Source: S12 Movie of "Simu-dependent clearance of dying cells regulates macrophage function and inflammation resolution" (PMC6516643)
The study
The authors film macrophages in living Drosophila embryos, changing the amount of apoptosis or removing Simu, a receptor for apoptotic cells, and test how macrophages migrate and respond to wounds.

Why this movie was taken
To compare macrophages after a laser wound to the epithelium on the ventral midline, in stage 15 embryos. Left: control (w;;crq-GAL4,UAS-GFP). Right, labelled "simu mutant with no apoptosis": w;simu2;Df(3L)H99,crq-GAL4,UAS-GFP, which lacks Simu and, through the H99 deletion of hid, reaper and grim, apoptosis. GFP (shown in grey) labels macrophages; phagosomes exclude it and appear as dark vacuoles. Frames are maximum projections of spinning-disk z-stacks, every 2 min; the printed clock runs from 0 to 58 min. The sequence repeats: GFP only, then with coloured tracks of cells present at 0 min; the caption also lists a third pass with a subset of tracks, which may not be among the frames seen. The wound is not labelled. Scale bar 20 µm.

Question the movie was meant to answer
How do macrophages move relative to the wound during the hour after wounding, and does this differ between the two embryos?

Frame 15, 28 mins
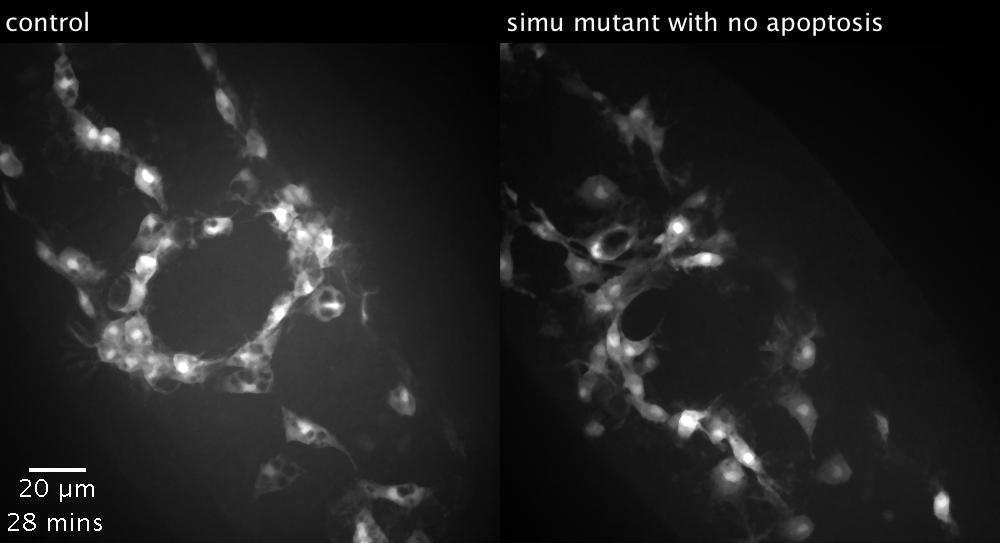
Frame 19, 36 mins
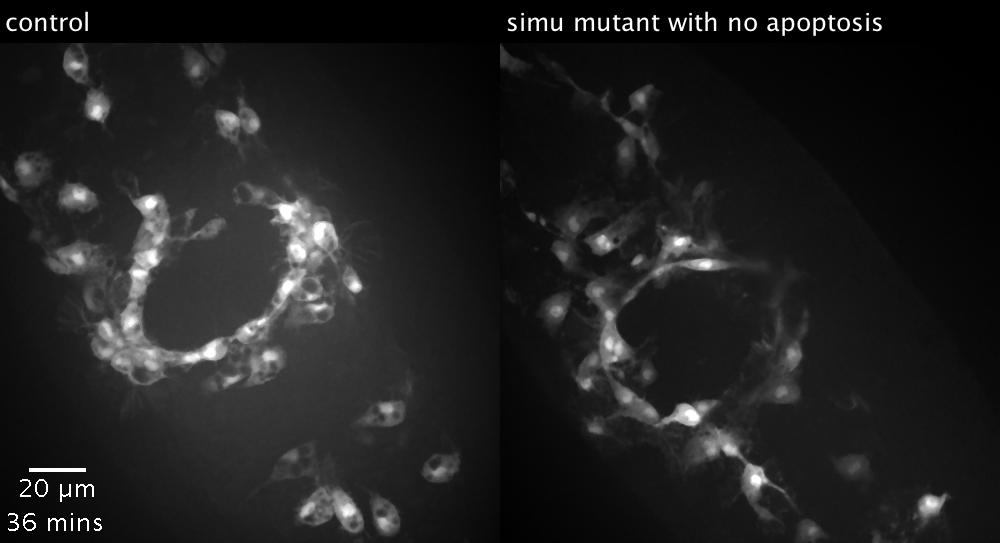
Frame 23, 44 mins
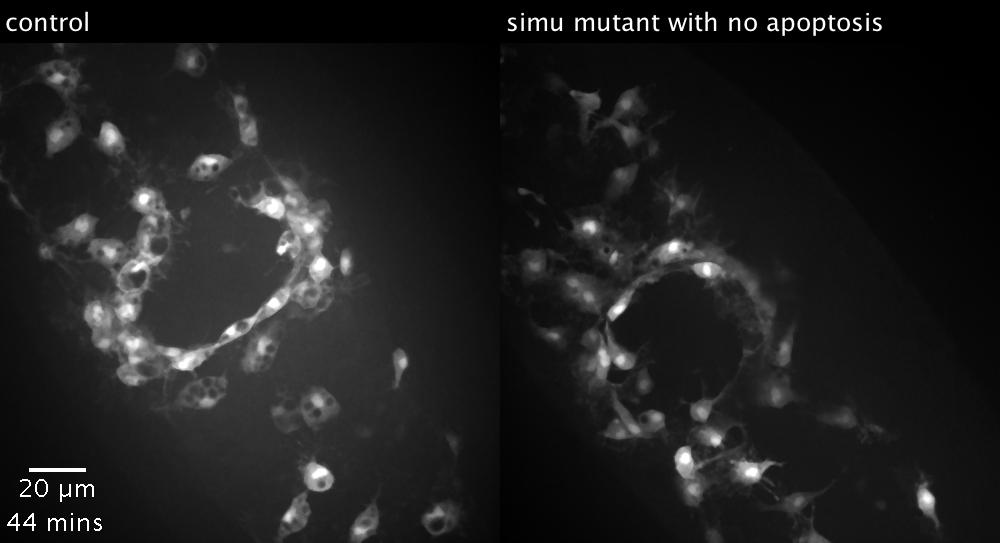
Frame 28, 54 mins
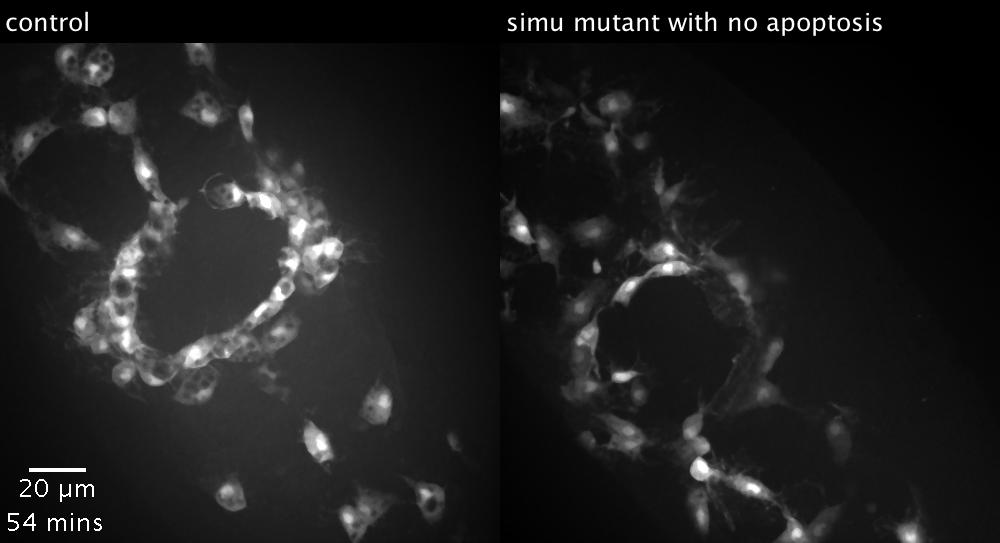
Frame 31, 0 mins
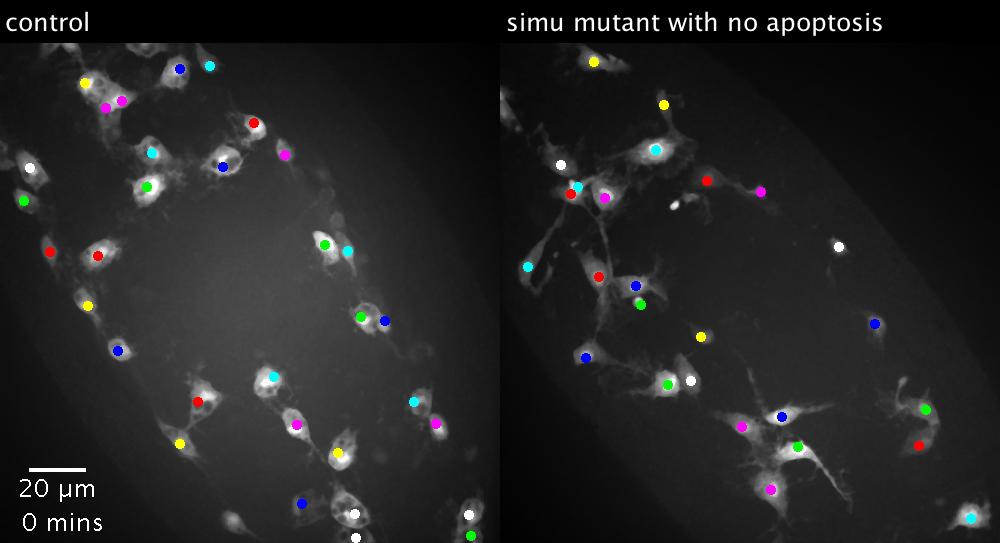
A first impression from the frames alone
A macrophage apparently crosses the opening as a faint body although the ring never fills. Seen: the stalked cell shortens to a knob and dims by 42 min. A faint body lies inside the opening at 44 and 46 min, and fine processes on the opposite arm reach toward it. In the tracked pass (frames 51-56) the same cell's track leaves the arm and crosses by about 35 µm. Inference: the opening can be crossed, perhaps on a deeper surface, so the empty centre may reflect missing substrate or adhesion in one plane rather than a physical barrier. The dimming needs explaining, because a maximum projection should keep a cell bright unless it leaves or nears the edge of the stack, thins out, or is masked by tissue or debris.

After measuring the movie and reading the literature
Macrophage may dim while crossing an open wound
In one wounded fly embryo, an immune cell at the wound rim disappears from one side as a much fainter spot crosses the empty middle to the other side, and the spot is probably, but not provably, the same cell.

The test that would settle this, following the cell through the z-stack, cannot be made from projections. What follows rests on one event in one control embryo, with the faint body in two frames.

After a laser wound, macrophages gather into a ring that stays open on one side and empty in the middle. A bright knob sits on the flank-side arm until 42 min and is gone at 44 min. In that interval a compact faint body appears about 12 µm further in; at 46 min it is another 10 µm on, near the opposite arm. It is far above background and the embryo is not drifting. The authors' track joins these into one cell moving about 33 µm between 42 and 50 min. The observation is confirmed.

Whether it is the same cell is inferred. The timing and straight path favour it. The body carries 24%, then 62%, of the knob's 42-min signal, as a cell leaving and re-entering the imaged slab might. But the knob had varied about two-fold while still on its arm, so brightness is weak evidence of depth. Two of the three episodes of bodies in this interior, at 18-24 and 30 min, are not linked to the knob, and the second occurs while the knob is still in place. Opposite-arm processes extend before the body appears and touch it at 46 min, which would also suit a captured fragment. Arm-intensity sums were inconclusive, and both fell at 44 min. I put a true crossing at about 60%.

The wider inference, that the centre lacks substrate or adhesion rather than being blocked, is untested. That an opening can be passed at all is better shown by 1 simu mutant cell in S5, which crosses in plain view, about 48 µm in 14 min (scale from its bar), with area 667-865 px. Among 5 other wound movies this was the one clear case; I noticed no dim crossing, by eye on sampled frames. In four of those movies a control embryo has cells or lamellae within the centre, so a centre empty for the hour is not a rule.

Fig 8a draws the track, but the passages read do not discuss it. The nearest paper opened, PMC11392819, already reports rapid clearance of the central necrotic core. What is left as new is a single possible arm-to-arm transfer. Its main use is as a warning that projections and leaver counts can miss movement within a wound.

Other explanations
1. Different object: the knob sinks or retracts, and an unrelated deep macrophage or GFP debris surfaces (about 23%). For: 2 unlinked episodes, at 18-24 and 30 min, in the same area. Against: timing and straight spacing. Left-arm box falls 220,518, 178,952, 161,186 at 42-46 min, which does not suggest retraction, but the box is crowded. Test needed: z-stacks; not available.
2. Shed fragment, or bulb on an opposite-arm process (about 14%). For: processes at 42 min and joined tail at 46 min. Against: the body brightens and the whole knob disappears. Test needed: frames closer than 2 min; not available.
3. Thinning in plane (about 3%). Against: compact body, about 28 µm2.
4. Drift, noise, compression (below 1%).

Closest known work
Nearest, opened in passages: PMC11392819. Fly embryo wounds have a necrotic core ringed by annexin V-positive cells, and engulfment of the core in the wound centre is called rapid and efficient, so access to the centre is already accepted. Left as new: one track in which a rim cell may dim and move from one arm to the other.
PMC6516643 (source, opened): same embryo, track drawn, crossing not described.
PMC4985561 (opened in passages): pupal wing; attractant inferred to come from the wound margin for 30 min; no crossing in the passages.
PMC7428013 (opened in passages): same assay; cells keeping contact with the wound or its edge are not leavers; calls the nerve cord a migratory substrate; no crossing in the passages.
PMC4194352 (opened, nothing relevant returned). PMC5695906 (laminin and hemocyte migration): not opened.

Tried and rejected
Drift and noise: rejected. One stationary deep object: patch excess at the 46-min position is 10.4, 9.2, 8.1 and 27.0 at 22, 24, 30 and 46 min and near zero otherwise; the 44-min position is 10 µm away, so one fixed object does not explain both frames, but separate objects remain possible. Arm bookkeeping: at 42, 44, 46, 48 min left is 220,518, 178,952, 161,186, 152,511 and right 378,523, 327,631, 319,526, 364,219; the rise at 48 min could be arrival, but right at 48 is still below 42, so the test is inconclusive. The argument from dip and recovery was weakened, because the knob varied about two-fold before leaving. First detection script printed nothing, rerun in a check.

